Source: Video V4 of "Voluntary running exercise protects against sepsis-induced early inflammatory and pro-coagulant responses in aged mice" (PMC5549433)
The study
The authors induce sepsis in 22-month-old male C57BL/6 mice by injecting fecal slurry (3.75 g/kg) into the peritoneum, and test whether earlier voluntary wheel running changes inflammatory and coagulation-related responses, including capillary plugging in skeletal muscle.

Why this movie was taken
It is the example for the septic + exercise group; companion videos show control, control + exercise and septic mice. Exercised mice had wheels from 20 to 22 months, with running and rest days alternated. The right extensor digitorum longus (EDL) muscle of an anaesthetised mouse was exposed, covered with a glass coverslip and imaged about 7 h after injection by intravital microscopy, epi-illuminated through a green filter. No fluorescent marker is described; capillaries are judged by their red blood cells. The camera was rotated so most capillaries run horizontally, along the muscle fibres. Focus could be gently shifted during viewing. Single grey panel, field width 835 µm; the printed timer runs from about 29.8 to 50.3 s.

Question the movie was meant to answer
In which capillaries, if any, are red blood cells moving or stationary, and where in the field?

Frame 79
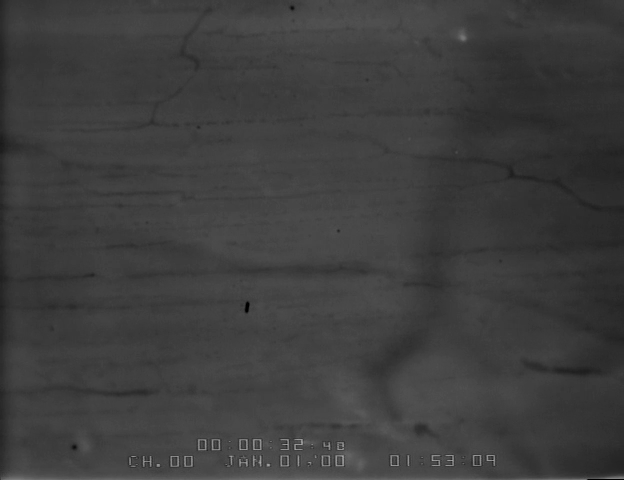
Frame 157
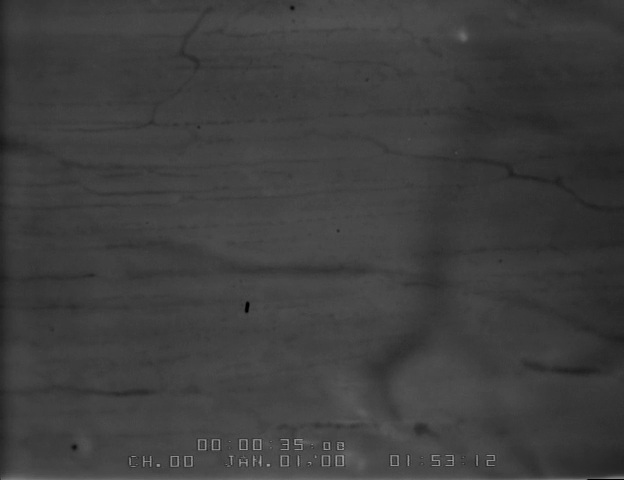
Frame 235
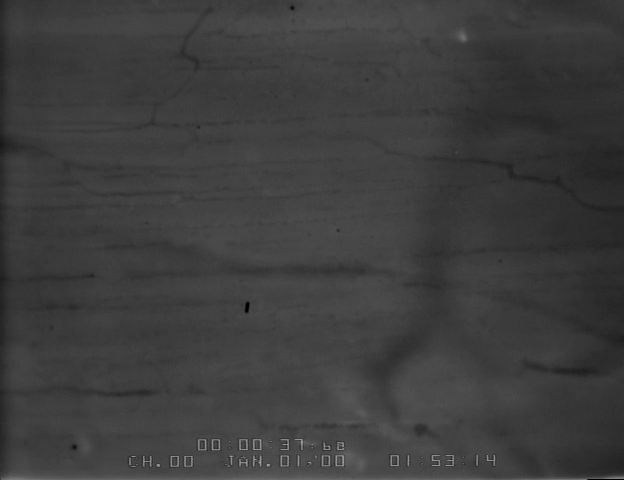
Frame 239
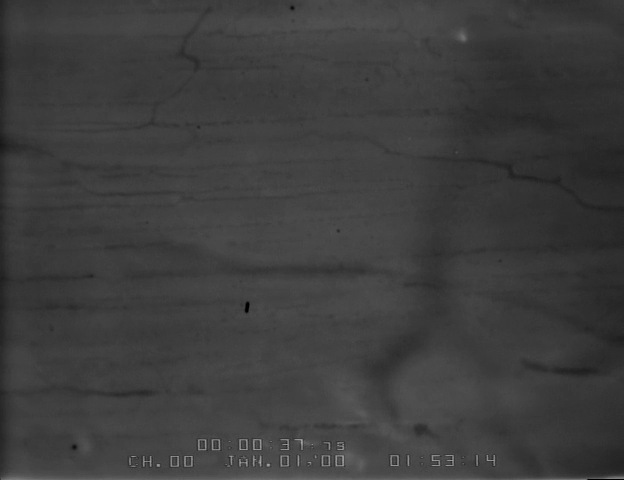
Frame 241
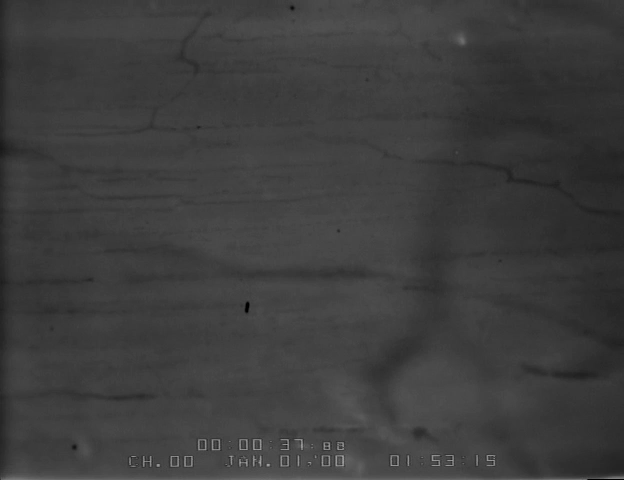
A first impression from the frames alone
One arm of a capillary junction creeps while the other holds single red cells, still spaced by plasma, motionless for about 19 s. Seen: the beads beyond the junction keep their order and spacing from about 31 s to the end, while cells on the near side of the same junction move away from it at about 5-10 µm/s. Both arms share the junction's pressure, so simple loss of upstream supply does not easily explain this stall. Inference: the still arm is blocked further along, or the pressures at its two ends happen to match. Its cells are not packed, so crowding is not needed to stop them. If plasma were seeping through a leaky plug, the cells should drift and crowd against it. Even spacing therefore hints that plasma has stopped too.

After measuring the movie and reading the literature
A "stopped" muscle capillary creeps imperceptibly toward its junction
In one septic, exercised mouse, a row of dark beads that looks frozen in a muscle capillary beside flowing blood slips as a group by about 2 µm in 17 s toward the junction, so it is nearly but not fully still.

Two tests came up short and come first. No mark fixed in the same muscle fibre could be found, so sliding of one fibre is not excluded. One focal plane cannot show whether the bead row opens into the node.

The first reader saw cells leave a capillary node on one side while spaced beads stay still on the other. The contrast is real. After registration the row forms upright stripes from frame 41 to 615, while the near-side upper capillary carries cells away at 6-9 µm/s and the thin winding limb brings cells in at 13-15 µm/s. A second stream was missed: cells run left along x=155-190 at about 9-13 µm/s, clearest before the tissue jump, crossing over still beads and pointing to an out-of-focus side branch. The argument that both arms share one pressure is therefore uncertain.

The reader named slow common displacement as a refuting test, and it came out positive. Four boxes on the row drift toward the node at 0.14-0.20 µm/s, about 2 µm over the movie. In a scan of tiles that did not favour the row, both row tiles stood out and 0 of 37 others drifted as fast. The still rows used as comparison did not creep: one 15-20 px below and one in septic V3. So the count is 1 of 3 still bead rows. Short windows are noisy, some row boxes read zero, two far boxes reversed before the jump, and one left-hand vessel shifted the other way.

Seen: one row displaced as a group relative to nearby tissue. Untested: that cells rather than a fibre moved, and why. Residual flow past a high resistance or nearly balanced end pressures would both fit. The inference that plasma has stopped is not supported, because slow plasma could carry cells together with their spacing kept.

The paper already counts moving and stationary capillaries in the same fields, calls this movie moderate stoppage, and plots plugging near 50% for the group. Stopped capillaries beside perfused ones are standard in sepsis, and V3 shows a still arm beside a flowing one. What is left is small: in one vessel of one animal, a row that would be scored as stopped seems to move at a speed roughly 40 to 90 times lower than that of its neighbours. The original recordings and a plasma label are needed to decide whether that is flow.

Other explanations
- One-fibre sliding or tilt: vessels above and below do not move and 0 of 37 other tiles match, but no same-fibre mark could be tested. About 25%.
- Fixed wall features or camera dust as the beads: dust was masked; beads follow tissue across the jump, and the tile scan excluded tiles containing dust. About 7%, overlapping with fibre sliding.
- Tracking error or the moving stream leaking into the boxes: possible at x<193, unlikely at x=204-271. About 8%.
- Fast flow aliased to look still: fixed irregular gaps for 19 s argue against it. Under 2%.
- Row and stream at different depths without connection (a question separate from creep): about 35%; it removes the shared-junction argument but not the still row.
- Platelet or fibrin plug versus pressure balance: cannot be separated without labels.

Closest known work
Nearest, opened: PMC4634189. Septic rat muscle; stopped flow = red cells arrested for 30 s, intermittent = at least one arrest; stopped capillaries coexist with fast ones. Same phenomenon. Left as new: a sub-µm/s drift inside one row that would be scored as stopped.
- PMC5549433 (source, opened): same counts, no drift measured in passages read.
- PMC3224481 (opened): review; stopped and intermittent capillaries close to perfused ones, reversible by topical acetylcholine, so microthrombi are not essential.
- PMC5618077 (opened): the authors' group's review of platelet and microthrombus plugging; mechanism, not this motion.
- PMC6750893 (not opened): red cells and balanced outflow at capillary bifurcations.
- PMC4425974 (not opened): capillary hydraulic conductivity by cannulation.
Ten or fewer searches of titles and abstracts cannot show that creep is unreported.

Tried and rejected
- Global velocity fit on the static row: peaks near zero and is too coarse to see creep; it gave -2 and -6 µm/s in two windows with almost no gain over zero.
- Bead box x=276-289 gave a spurious 4.1 µm jump, attributed to camera dust at (273,122); masked later, but this box stayed noisy (-0.343 and -0.017 in two windows).
- Tracking across the jump: pattern changes, so windows were split.
- Left lower near-side vessel: too noisy (+0.04 +/- 0.05, +0.15 +/- 0.10).
- V3 right arm, 0.257 +/- 0.046: surrounding boxes there drift about 0.16 too, so no creep is claimed.
- V3 tile scan: one outlier of 47, residual -0.14 at (270,302), not followed up.

